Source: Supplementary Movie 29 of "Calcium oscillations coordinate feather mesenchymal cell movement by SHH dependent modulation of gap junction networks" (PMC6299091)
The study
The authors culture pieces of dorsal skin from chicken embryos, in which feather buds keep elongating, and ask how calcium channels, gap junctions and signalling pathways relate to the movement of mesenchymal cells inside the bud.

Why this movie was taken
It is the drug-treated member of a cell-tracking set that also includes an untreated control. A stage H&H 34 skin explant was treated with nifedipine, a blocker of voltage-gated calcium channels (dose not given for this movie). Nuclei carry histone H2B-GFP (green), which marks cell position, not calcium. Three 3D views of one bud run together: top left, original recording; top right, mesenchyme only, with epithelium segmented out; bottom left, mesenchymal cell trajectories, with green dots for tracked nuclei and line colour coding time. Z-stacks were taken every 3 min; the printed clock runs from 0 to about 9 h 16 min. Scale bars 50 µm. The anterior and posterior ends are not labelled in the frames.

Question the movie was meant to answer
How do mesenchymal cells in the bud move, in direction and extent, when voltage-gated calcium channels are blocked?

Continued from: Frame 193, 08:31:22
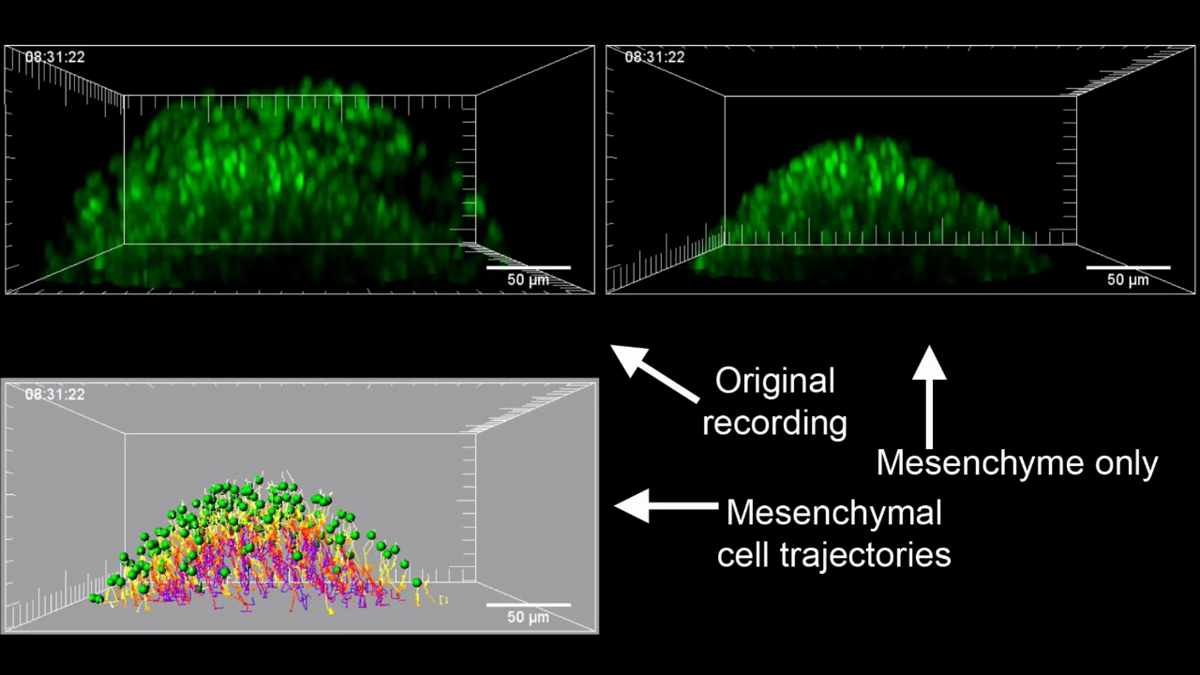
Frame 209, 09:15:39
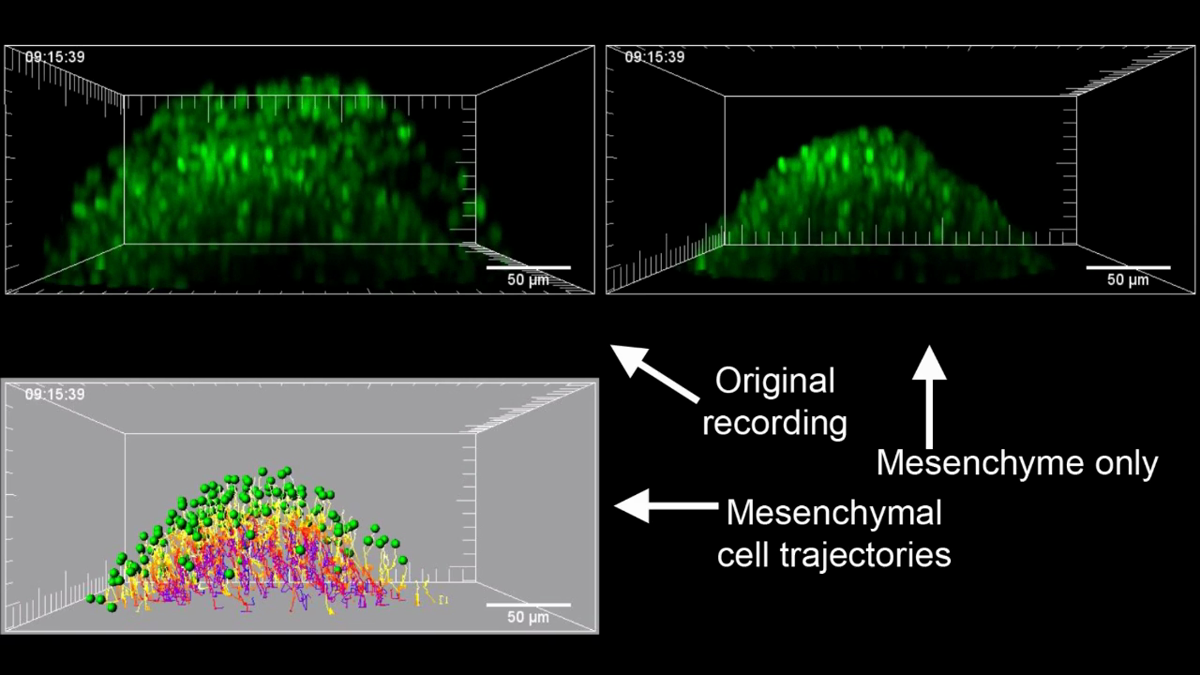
The bud ends the recording still being raised, mostly after about 08:51. The mesenchymal top climbs about 4–5 µm, the epithelial tip about 4 µm and core nuclei about 3–4 µm, so no cells push ahead of their cover. Core nuclei mostly keep their neighbours. Many tracked nuclei low on one flank stay almost level meanwhile, so this lift is not purely rigid drift: the crown rises relative to that flank, as it would if tissue expanded beneath it.

A compact, bright nucleus stands out on the upper flank from about 08:55 and shows two lobes by 09:15. It has no counterpart in the mesenchyme view, so it is probably an epithelial cell entering division, with daughters not yet separate.

Over nine hours the epithelial tip and mesenchymal top gain about 30 µm, and core nuclei roughly 20–25 µm. The completed tracks run mainly upward, early segments deep and late ones near the surface, fanning slightly at the flanks. Under nifedipine the mesenchyme therefore moves without a common sideways course or pronounced lean in this view; movement along the line of sight is poorly seen. Whether blocked calcium entry removed a shared direction needs the control.

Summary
The bud is a mesenchymal core under epithelium, and its elongation depends on signalling between the two. Other work links that elongation to mesenchymal calcium signalling and movement, with the gap junction protein Cx43 spreading the signal (PMC11161087). Here nifedipine should reduce calcium entry, but H2B-GFP shows only nuclei.

The bud sinks 7–10 µm by 00:32, holds nearly level, then rises from about 01:20 and regains its starting height by 02:21. Epithelium and mesenchyme then rise together in stages, with pauses around 03:15–03:50 and for much of 04:42–06:40. Between 07:31 and 07:35 every layer drops 2–3 µm at once, and from then to the end the bud climbs fastest, the tip gaining about 16 µm in 100 minutes, half the net rise. By 09:16 the tip and mesenchymal top stand about 30 µm above their start, and core nuclei roughly 20–25 µm. Core nuclei largely keep their neighbours, and the mesenchyme's visible base widens from about 160 to 220 µm. The bud stays a broad dome, so its cells are probably carried mainly by tissue expanding from below or by explant drift.

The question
Under nifedipine, mesenchymal cells move mainly toward the bud surface, with net displacements of about 20–30 µm, fanning slightly at the flanks. Their net sideways displacement in the core is only about 3 µm. The frames at 00:00, 04:42 and 09:16, with the completed tracks, show this best.

A companion recording (Supplementary Movie 28, probably the untreated control, though its label was not available) looks different. Its mesenchyme rises by a similar 20–25 µm but also moves about 20 µm to one side, its crown shifts the same way, and its tracks bend together. The nifedipine bud therefore seems to lack a shared sideways direction more than it lacks movement.

The movie answers in part. Shared lift inflates apparent migration, sideways movement along the line of sight is poorly seen, the anterior–posterior axis is unmarked, and this compares one bud with one bud.

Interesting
Tissue may push the bud up from below. By 09:16 tracked nuclei lie mostly near the mesenchymal surface, while untracked mesenchyme fills the space beneath, and in the last interval the crown rises while nuclei low on one flank stay level. Pure drift would not do that, but tissue entering the volume could contribute. Deeper stacks with beads fixed to the substrate would separate them.

The fast late rise follows a sudden drop of the whole bud at 07:31–07:35. The explant or focus may have been disturbed, so this rise is the part least safely read as growth. Cells escaping the drug is another guess, since dihydropyridines such as nifedipine are light-sensitive (PMC8070562); drug replenishment and calcium imaging would test it.

Cells probably still divide in both layers. A mesenchymal nucleus low on one flank becomes two around 03:05–03:13, and epithelial nuclei probably divide near 04:30, at 04:54–05:18 and around 09:15. Proliferation may therefore be less sensitive to the block than coordinated movement, but the events are few and some could be dying nuclei. Counting phospho-histone H3 and a death marker in treated and control buds would test this.

